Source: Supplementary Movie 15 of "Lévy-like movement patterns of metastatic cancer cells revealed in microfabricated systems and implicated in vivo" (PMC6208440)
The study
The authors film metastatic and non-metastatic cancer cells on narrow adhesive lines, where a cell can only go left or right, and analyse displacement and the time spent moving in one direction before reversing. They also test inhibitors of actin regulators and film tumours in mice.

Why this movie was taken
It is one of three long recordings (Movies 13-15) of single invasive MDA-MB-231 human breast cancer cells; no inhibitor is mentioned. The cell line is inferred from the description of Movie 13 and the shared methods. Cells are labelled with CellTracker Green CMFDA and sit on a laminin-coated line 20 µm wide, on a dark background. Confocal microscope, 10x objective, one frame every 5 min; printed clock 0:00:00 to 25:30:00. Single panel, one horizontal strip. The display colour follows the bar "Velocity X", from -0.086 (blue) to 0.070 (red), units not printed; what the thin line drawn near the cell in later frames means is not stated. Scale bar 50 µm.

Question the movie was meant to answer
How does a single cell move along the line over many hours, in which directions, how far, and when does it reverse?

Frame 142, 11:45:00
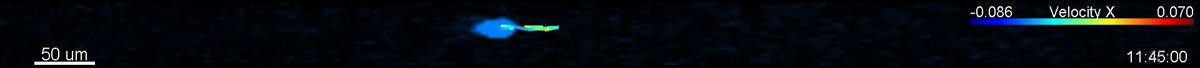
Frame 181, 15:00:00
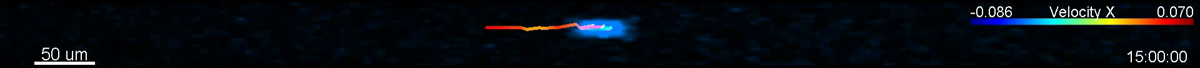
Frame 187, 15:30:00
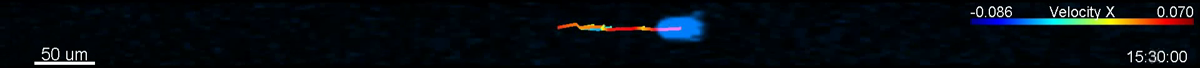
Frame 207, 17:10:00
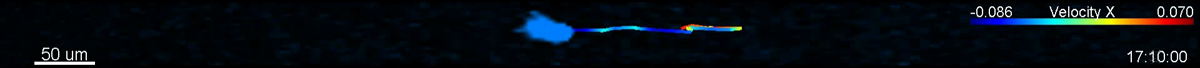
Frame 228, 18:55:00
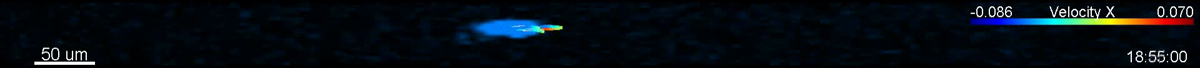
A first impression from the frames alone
Direction contests recur near the borders of laminin the cell has already covered, as if it senses its own trail. Frames: the first rightward run ends about 270 µm right of the start (9:45-10:20). When the cell returns at 13:20-13:55 it crosses already visited laminin at near 130 µm/h. It then slows, steps back about 11 µm and later retreats about 26 µm (14:45) within roughly 10-45 µm of entering unvisited laminin. The fast leftward run from 18:55 also stays on visited laminin. It turns at 20:25, only about 25-30 µm past the old left limit of the body, and shuttles there for over an hour before entering new ground. So both first entries onto new laminin after a reversal come with a contest. The notes consider fixed laminin defects, but not a footprint laid down by the cell. Established: other cell types on adhesive lines, such as MDCK, have been reported to deposit a footprint that biases later movement and to turn at the edge of explored territory. Inference: this cell may secrete or remodel matrix, or leave integrin-rich remnants, making visited laminin easier to cross. Against a simple version: it turns at 12:25 well inside visited ground, and it moves fast on new laminin at 15:05-15:55 and 21:40-22:30.

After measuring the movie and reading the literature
Turns near old borders fit chance
A crawling breast cancer cell hesitated just after passing the edge of ground it had already covered, but across three long films only 3 of 7 such crossings brought a clear retreat, no more than chance predicts, so the films do not show that it senses its own trail, though cells did slow somewhat near those edges.

A cell that lays down its own track could feel where that track ends. The first reader saw a breast cancer cell hesitate just after crossing the limits of line it had covered, and proposed such a trail. No movie stains or conditions the line, so the cause cannot be tested here; what can be tested is whether hesitations gather at those limits.

The two hesitations are real. Tracking and raw frames show the cell returning rightwards at 129 µm/h, passing its old limit, and stepping back 12 and then 26 µm. The leftward run, 184 µm/h, overshoots the old left limit by about 32 µm, and the cell then shuttles for over an hour.

Gathering at borders is not shown. In Movies 13-15, three cells, a retreat of at least 10 µm followed 3 of 7 returns to unvisited line. Shuffled tracks give 47% (p = 0.72). Because that null proved conservative in simulation, I also used the rate at arbitrary places along the line: about two of seven expected, P = 0.34. Two crossings in Movie 14 went straight through. The Movie 15 cell also turns inside covered ground and on new ground, and both contests fall after it became larger. In simulation the test caught a strong border rule in 60 of 60 runs, a weaker one in 32 of 60. So a strong rule is unlikely; a mild one is open.

Some measurements lean the other way. All three cells were slower 10-60 µm before a border than deeper inside (ratios 0.67-0.80, pooled p = 0.02). That test was chosen afterwards and is too lenient (12% false positives at 5%), and slow phases of cells may explain it. The 20:20 contest is unusually long (0.04, uncorrected), and leaving out a border the cell had just made, Movie 15 is 2 of 2 (P = 0.09). A fixed bad spot found no support: time spent at a place did not match between passages.

The source paper already describes clusters of small steps between long runs, citing Movies 13-15, and plots 18 long trajectories; I found no test against visited ground. Footprints are known in MDCK, Caco2 and some RPE1 cells on fibronectin lines (PMC8257581). Their signature, regular swings in a slowly widening territory, is not seen in Movie 13, which advances for many hours over new line.

I put a trail at about 15%. The authors' 49 long trajectories, and conditioned lines, would decide it.

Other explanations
1. Self-laid footprint favouring visited ground: about 15%. For: slowing before borders in 3 of 3 movies; two contests in Movie 15, one in Movie 14, a stall in Movie 13; shown in MDCK, Caco2 and part of RPE1 cells. Against: 3 of 7 is chance level; two clean pass-throughs in Movie 14; fast runs on new laminin; Movie 13 advances over new line for many hours with few reversals. Slowing before the border is also not the footprint prediction as published, where cells run persistently inside and reverse after overshooting. Untested: any deposit.

2. Fixed laminin defects: about 7%. For: the cell lingers near 420-510 µm in three passages. Against: time spent per 20 µm bin does not correlate between passages (rho 0.15, p = 0.67; rho -0.23, p = 0.46; one cell, 10 and 13 bins). The line is invisible in this movie.

3. Tracking or display artefact: about 3% for the contests. The overlay and thresholding add several µm, but retreats are plain in raw frames and in the authors' trail line.

4. Contact with another unlabelled or off-crop cell: cannot be tested. The main dataset used only singly occupied tracks.

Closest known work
PMC8257581 (opened, passages), Nat Commun 2021. Same: single cells on adhesive lines including 20 µm; cells overshoot and reverse just past visited ground; deposited fibronectin and laminin; conditioned lines make cells persistent. Shown in MDCK and Caco2, and in a subset of RPE1. Differs: fibronectin lines, regular oscillations, hundreds of trajectories, not MDA-MB-231, not laminin lines. What would be left as new: only whether MDA-MB-231 on laminin has a weak version, which these movies do not show.

PMC12392504 (abstract opening only, not opened): MDA-MB-231 hop in a limit cycle on two-square patterns. Differs: geometry, no visited border.

PMC4435734 (abstract opening only, not opened): exosome secretion supports persistent movement of tumour cells. Differs: no re-visiting test on lines.

PMC6208440, the source (opened): small-step clusters and long steps; no spatial memory test found.

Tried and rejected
- First tracker let the coloured trail split the body; replaced.
- Phantom levels alone: neighbouring levels share events, so they were used only as a second null beside block surrogates.
- Block surrogates: found conservative in simulation (0.20 real against 0.37 surrogate), which is why the second null was added.
- Slowing test: pooled p = 0.02, but too lenient on memoryless walkers (12% at the 5% level); reported as a hint against my reading, not as a finding.
- Fixed-spot test by correlating dwell between passages: no correlation, low power.
- Movies 1 and 2: an outward advance and a nearly static cell in the sampled frames; neither can serve as a test.

